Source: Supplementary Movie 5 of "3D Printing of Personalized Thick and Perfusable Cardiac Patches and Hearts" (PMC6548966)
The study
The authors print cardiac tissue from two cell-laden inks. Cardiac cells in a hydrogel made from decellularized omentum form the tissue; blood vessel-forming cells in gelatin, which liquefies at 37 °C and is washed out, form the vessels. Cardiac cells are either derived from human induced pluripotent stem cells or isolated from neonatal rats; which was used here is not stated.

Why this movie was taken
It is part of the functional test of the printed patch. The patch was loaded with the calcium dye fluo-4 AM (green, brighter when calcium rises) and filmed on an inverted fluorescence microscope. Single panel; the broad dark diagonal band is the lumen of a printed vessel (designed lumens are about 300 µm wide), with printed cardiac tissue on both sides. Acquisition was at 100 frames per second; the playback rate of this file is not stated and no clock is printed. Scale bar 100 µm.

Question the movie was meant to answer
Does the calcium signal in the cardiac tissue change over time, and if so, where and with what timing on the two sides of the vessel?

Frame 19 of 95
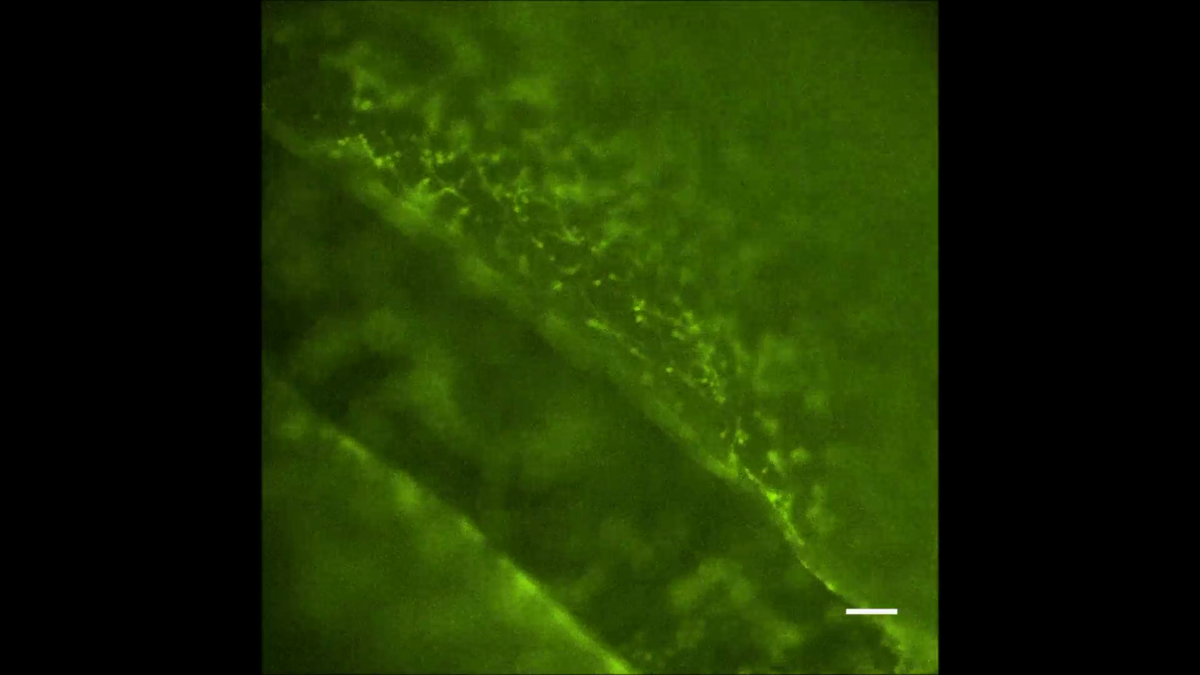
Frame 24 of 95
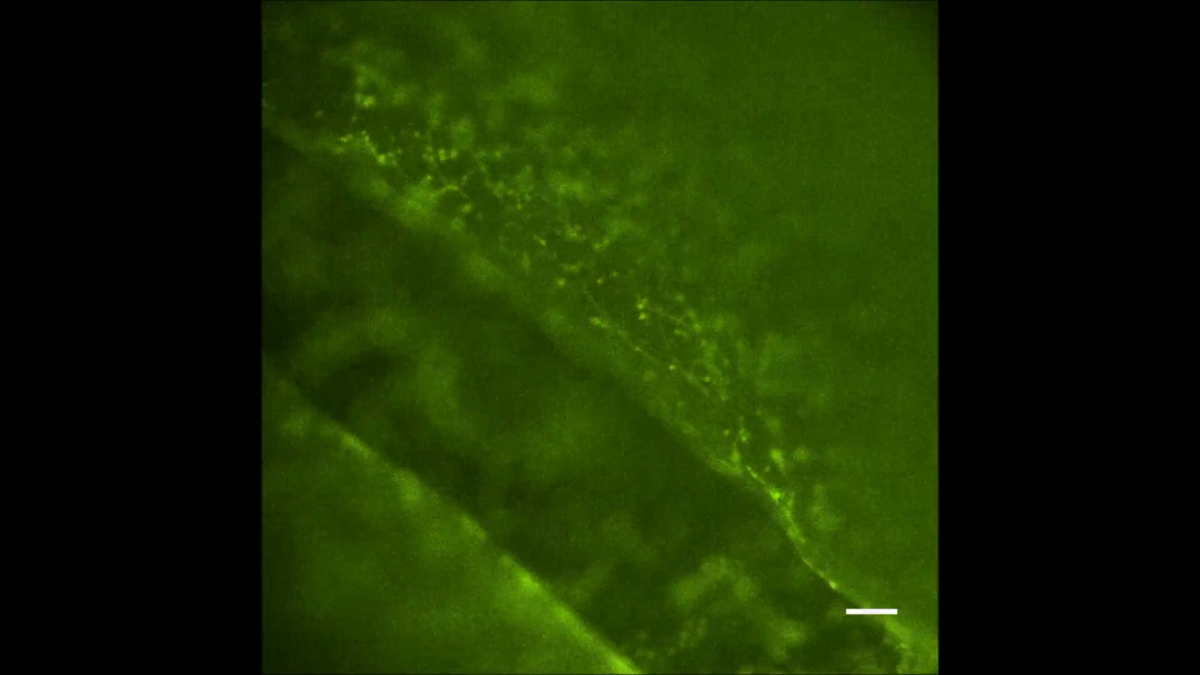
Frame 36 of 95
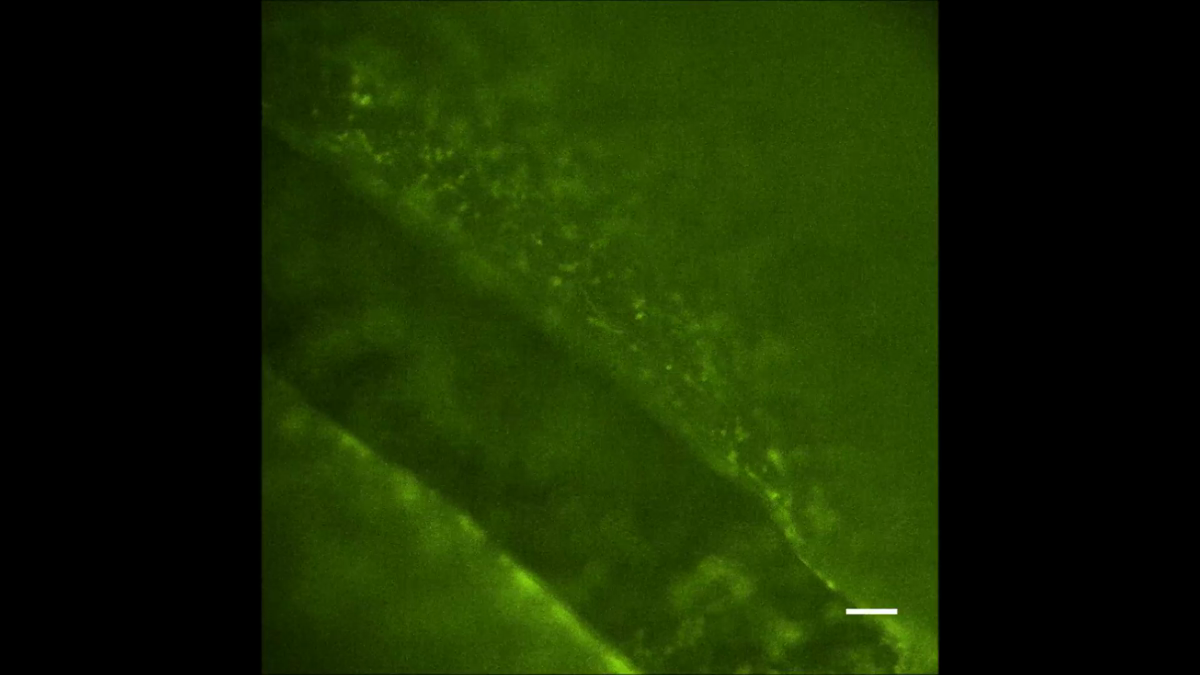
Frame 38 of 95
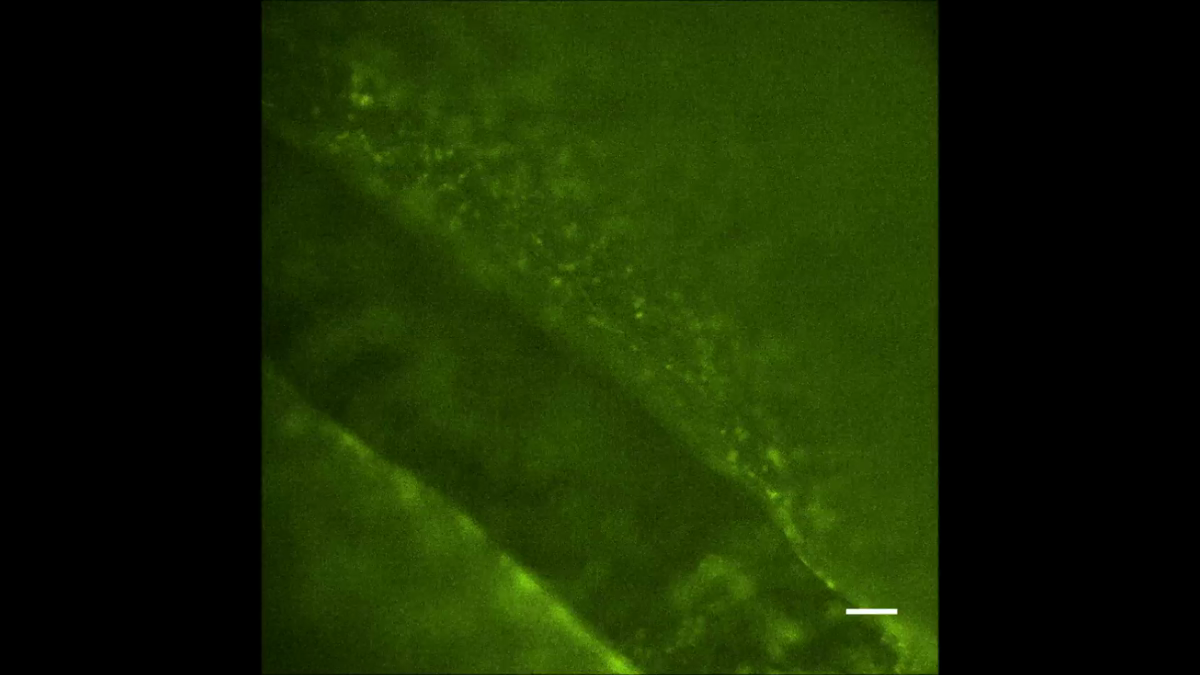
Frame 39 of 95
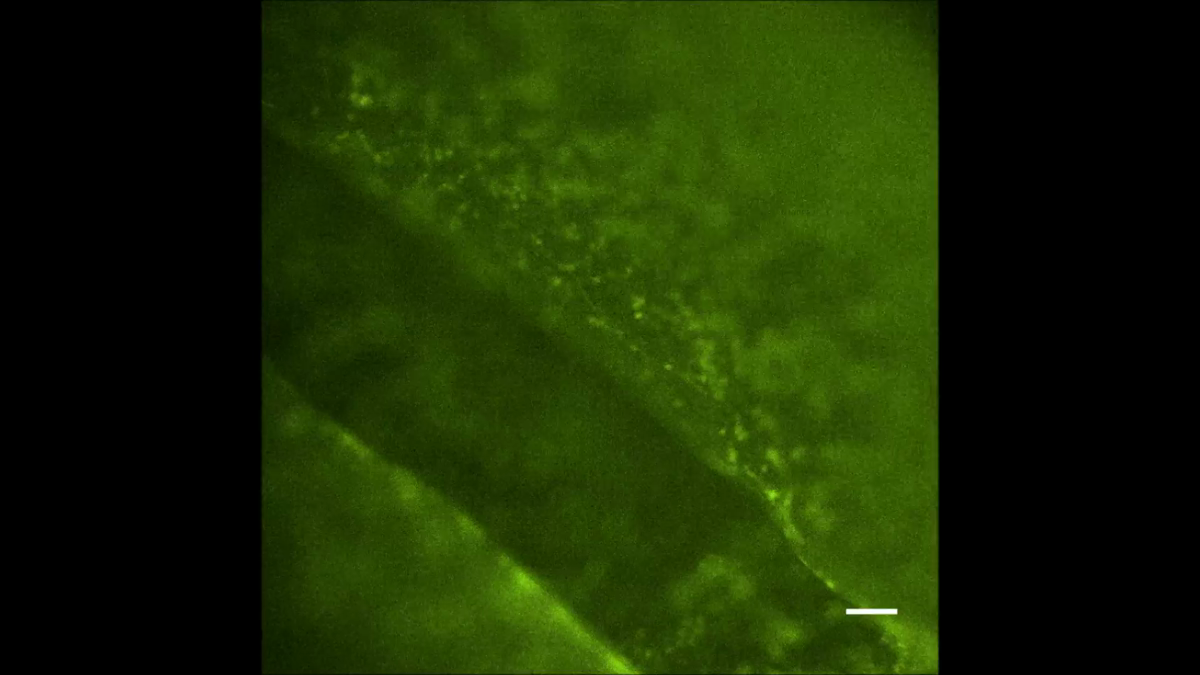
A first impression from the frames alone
Opposite bank releases calcium alone between beats one and two. Seen: after the first beat, fluo-4 behind the opposite rim stops falling at about frame 22, while still well above rest. The rim then brightens over roughly frames 26-32, by about a quarter of its first-beat rise where it is brightest. Over the same frames the cell-rich bank, its wall cells and the blurred lumen patches keep dimming, so lamp drift and light spill are unlikely. The same delay after beats two and three shows only decline. The order (tissue, then rim) reverses that of beats one and three. Inference: a local pacemaker, a returning wave around the channel, or spontaneous sarcoplasmic reticulum release shared by neighbouring myocytes. The cell-rich bank does not answer, so conduction in that direction was blocked, weak or refractory then.

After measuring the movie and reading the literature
One vessel bank fires an extra calcium pulse
Between the first and second heartbeats of a printed heart patch, the tissue on one side of the vessel channel showed a small extra rise in calcium that the tissue on the other side did not share.

The two banks of this printed vessel do not behave as one tissue throughout. What decides why, a voltage signal or a longer raw recording, is not available, so the cause stays untested.

After the first beat both banks release calcium and begin to recover. The cell-rich bank, its wall and the lumen patches dim steadily. On the opposite bank, tissue 45-130 px behind the rim stops dimming at frames 22-26. The tissue nearer the rim and then much of the rim brighten over frames 27-33. The rise is present at 3 of 5 rim sites and 5 of 5 sites just behind, against 1 of 102 sites elsewhere, and at none of these after beats two and three. The brightest stretch regains about a quarter of its first-beat rise. The first reader's observation holds, for one event in one movie.

It is not a product of lateral sliding. Registering on either bank, or not at all, gives 24-26%. Both banks slide together, yet one brightens. The matching excursion after beat two ran the other way, so it is an imperfect control, and a change of axial focus is unlikely but not excluded. The file appears to be refreshed every twelve frames; at the frame-25 refresh the deep tissue steps up, so its plateau is not a frozen block.

The order is suggestive. Deep tissue plateaus while the rim still falls, then the rim rises as deep tissue fades. My earlier comparison with a scaled later beat failed its own control and is not used. Beat two reaches this bank earlier than beat three at nearly all sites, with deep tissue first rather than last, and is small and slow. Refreshes at frames 37 and 73 mean that differences of a frame should not be pressed.

I infer an incomplete premature activation of the opposite bank, leaving partly unrecovered tissue. A secondary release on the falling transient, known from rabbit hearts, is the main rival and fits the slow spread. A returning wave is possible. That conduction was blocked is inference: no wave is seen to arrive and fail.

The authors report a fixed short delay and attribute it to a detour. Figure 4j's red trace shows the weak second beat and small ripples, but I found no comment on either; the supplement adds only captions. Movies 6 and 7 show no comparable event, in other fields.

This is a new example of a familiar irregularity. It matters mainly because one delay figure oversimplifies this vessel.

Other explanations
1. Secondary calcium rise / early-afterdepolarization-like release on the downslope, without a separate beat (about 0.3). For: it starts well above rest, is small, spreads slowly. Against: absent after beats 2 and 3. Test needed, not possible here: voltage dye or drug block.
2. Wave returning round the channel or arriving from outside the field (about 0.15). For: begins behind the rim; the paper proposes a detour. Against: no path is visible and the first bank does not re-fire. Wider field needed.
3. Motion or axial focus (about 0.08). For: whole-field lateral reversal of 4-5 px (8-10 µm) over f20-31. Rim texture relative to brightness rises mildly over f23-31, which is compatible with some refocusing. Against: both banks move together but only one brightens; correction leaves 24%; a similar excursion at f48-61 gives decline, though in the opposite direction, so it is an imperfect control.
4. Codec, lamp drift or bleaching (about 0.03). The deep plateau could have been frozen blocks, but at the f25 refresh the deep box steps up (81.2 to 82.9), not down. On probable intra frames alone the rim band is 97.5 (f25) and 95.4 (f37) while the cell bank drops 86.5 to 80.2.
5. Light spill from the other bank: unlikely, since that bank and the lumen are dimming (1 of 102 sites rising).
The remainder is unassigned.

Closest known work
Nearest opened: PMC4395163 (passages; rabbit long-QT hearts, voltage and calcium mapping). It defines secondary calcium rise as spontaneous increase on the downslope of the primary transient, and links it to early afterdepolarizations. Same: shape and phase. Differs: whole heart, drug-provoked, voltage recorded.
PMC6548966 (opened, source): same movie and traces; reports a fixed delay across the vessel.
PMC8097332 (opened, passages): follow-up printed patches; traces from three areas contracting synchronously under 1-2 Hz pacing. Same: patch type, fluo-4. Differs: paced; no local extra event in passages read.
PMC5644204 (opened, but the search returned little relevant): by abstract, arrhythmogenic mechanisms in 2D rat myocyte co-cultures on electrode arrays.
PMC6687119, PMC5568869 (listing abstracts only, not opened): models of spontaneous calcium release as trigger, with block or re-entry.
Left as new: only the setting, a one-sided extra transient across a printed lumen, seen once. Search covered titles and abstracts only.

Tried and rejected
Came out against or inconclusive: (a) the excess over a scaled beat-2 decay failed its beat-3 control, which drifted to -17, as large as the effect (+12). I therefore dropped it and used template-free slopes. (b) Rim at x 340-444 does not rise over f27-32 (2 of 5 sites), and only 1 of 8 sites deeper than 45 px rises. (c) 33 of 1308 blocks outside the bank also pass the peak-finder. (d) Rim texture does not settle axial focus. (e) 'Blocked' conduction is not demonstrated; no wave is seen to reach the other bank and fail.
Motion: bump persists with either registration or none. A check's registration failed on an unsupported argument and was redone. Movies 6 and 7: blocks with extra peaks are scattered or on moving edges.
Cannot be run: voltage, raw 100 frames-per-second stack, longer record, pacing from each bank.

